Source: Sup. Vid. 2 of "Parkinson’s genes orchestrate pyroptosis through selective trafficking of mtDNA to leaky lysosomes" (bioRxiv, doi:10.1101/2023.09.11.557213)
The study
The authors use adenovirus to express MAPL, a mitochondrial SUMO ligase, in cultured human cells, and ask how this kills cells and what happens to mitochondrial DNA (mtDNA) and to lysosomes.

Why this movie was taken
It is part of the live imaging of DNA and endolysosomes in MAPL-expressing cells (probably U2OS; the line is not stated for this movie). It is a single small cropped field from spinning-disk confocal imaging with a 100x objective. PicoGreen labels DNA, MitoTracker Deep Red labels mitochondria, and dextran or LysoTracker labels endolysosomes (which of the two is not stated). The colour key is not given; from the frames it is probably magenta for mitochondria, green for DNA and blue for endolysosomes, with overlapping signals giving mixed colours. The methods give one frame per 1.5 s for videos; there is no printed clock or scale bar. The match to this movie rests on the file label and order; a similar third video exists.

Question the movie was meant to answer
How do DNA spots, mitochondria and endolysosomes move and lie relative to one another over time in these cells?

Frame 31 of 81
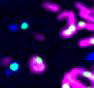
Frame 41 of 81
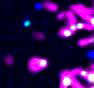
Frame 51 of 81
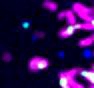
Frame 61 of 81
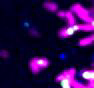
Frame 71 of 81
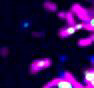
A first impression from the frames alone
A nucleoid at a future mitochondrial break takes on the DNA-plus-endolysosome signature before the break. In frames 39, 44, 51 and 55, PicoGreen at this small spot overlaps endolysosomal label and MitoTracker is relatively weak. At frame 60 the DNA-bearing end beside the gap shows the same mix. The loaded endolysosome has this mix of signals, whereas nucleoids elsewhere mostly lose only MitoTracker in the dim frames. In frame 39, the rounded mitochondrion's nucleoid shows PicoGreen excess without clear endolysosomal label. The bridge then disappears at about frames 59-60, leaving endolysosomal label in the gap. An endolysosome therefore seems to sit on one nucleoid for about 30 s before the break, at the stated frame rate. Lysosome contacts mark some fission sites in other cells. Here the contact might also sample or capture the nucleoid, but overlap in depth could give the same picture and no DNA is seen to leave.

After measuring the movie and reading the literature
Endolysosome lies near mitochondrial DNA before break
In one mitochondrion, a faint endolysosome lies in the loop beside a spot of mitochondrial DNA and overlaps it in 5 of 21 measurable frames before the neighbouring bridge parts, but contact and cause are untested and lysosomes beside dividing mitochondria and beside mitochondrial DNA are both already reported.

The tests that would show contact, capture or causation cannot be run here: there is one optical plane, saturated and compressed colour, and no LAMP1, ER, DRP1 or outer-membrane marker. What follows concerns one nucleoid, one bridge and one movie.

Endolysosomal label can be read only as blue above red. Control nucleoids with equally weak MitoTracker already look slightly blue. Against them, the target is unusually blue in 5 of 21 measurable frames from 37 to 60, in 0 of 20 earlier and 0 of 14 later, while five control regions give 0 of 64 in the same window. The excess is therefore local and precedes or coincides with the break. It is also absent in most frames, including frame 44 named by the first reader, and several times weaker than in the loaded endolysosome. A steady stay is not shown.

A blue object in the adjoining loop explains most of this. It is present from about frame 33, and in 16 of 24 frames from 37 to 60 against 4 of 96 at other mitochondrial edges. Its peak comes within 2-4 pixels of the DNA edge in frames 51, 55 and 56; isolated endolysosomes are about 5 pixels wide. In frames 39, 52 and 60 the peak is 6-8 pixels away although the nucleoid looks blue, and recompression of a loop-only object shifts the nucleoid by up to 16 units on average. Single frames are thus insecure. A lower nucleoid exceeds the same cut-off in 9 of 19 later frames, so the sign is not specific to this site.

The bridge fails at frames 59-60 and stays lost to frame 81, with blue in the gap in 60-64. Its weakest point is 5-7 pixels from the DNA edge: beside the nucleoid, not demonstrably at it. Tilting out of focus is not excluded. No DNA is seen leaving with the endolysosome.

The third video shows an endolysosome along nucleoids more clearly, but it is the paper's own transfer example and no lasting break was established. The paper reports lysosomes near mtDNA exit sites, not breaks, and Fig 3F crops this cluster away.

The nearest paper opened already finds lysosomes at 43 of 73 division sites in HeLa cells, and direct passage of mtDNA to neighbouring organelles is published. What is left is one weak example in a MAPL-expressing cell with a nucleoid nearby. Unsaturated stacks over many breaks and matched unbroken sites would decide it.

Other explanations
(1) Overlap in depth plus colour compression and saturation, no contact: for, 2x2 chroma, clipped blue, simulated mean shifts up to 16, blue peak 6-8 px away in frames 39, 52 and 60; against, 0 of 64 in control regions in the same frames. About 0.2. 
(2) Lysosome-marked fission near a nucleoid: for, blue in the gap in 60-64 and known biology; against, one event, no ER or DRP1 marker, break about 0.5 micrometre from the DNA edge (scale inferred from the Fig 3F bar). About 0.1. 
(3) DNA sampling or capture: for, the paper's Fig 3G event; against, no green is seen leaving with blue and the nucleoid persists, no target excess in 14 of 14 measurable frames after the break. About 0.05. 
(4) Bridge tilting out of focus: for, single plane, other objects fade; against, loss lasts frames 61-81 with both ends bright. Compatible with any of the above and not excluded.

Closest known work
Nearest, PMC8429648 (opened, passages): lysosomes at 43 of 73 division sites before fission in HeLa, usually after ER. Same: lysosome at a coming break. Differs: no nucleoid reading in the passages seen. Left as new: only one example in a MAPL cell with a nucleoid about 0.5 micrometre away. 
PMC12527936 (opened, passages): published source; lysosome recruited to a mitochondrial tubule removes mtDNA and leaves; no break described in those passages. 
PMC11970507 (opened, passages): mtDNA passes directly to a nearby recycling organelle under replication stress, with retromer-linked fragmentation; no timing of a lysosome at a nucleoid before a break in the passages seen. 
PMC9640553 (opened, passages): endosomes recruited near nucleoids after mtDNA damage. 
PMC6176412 (abstract only): mitochondrion-lysosome contacts as sites of fission. 
PMC3654481 (abstract only): yeast, ER-associated division linked to nucleoid distribution.

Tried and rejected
Raw blue minus red without controls looked convincing but equal-red controls give about 31. A constant 30 s stay was rejected: 16 of 21 measurable frames are ordinary. Uniqueness to this nucleoid was rejected: another exceeds the cut-off in 9 of 19 later frames; whether its mitochondrion broke was not scored. Pure codec bleed was tested and cannot be excluded for single frames. A general frame-wide colour shift was rejected: 0 of 64 control measurements exceed the cut-off in frames 37-60. Photobleaching was rejected as the cause of the gap because both ends stay bright. Fission at the contact in file05 could not be followed around frames 56-64.

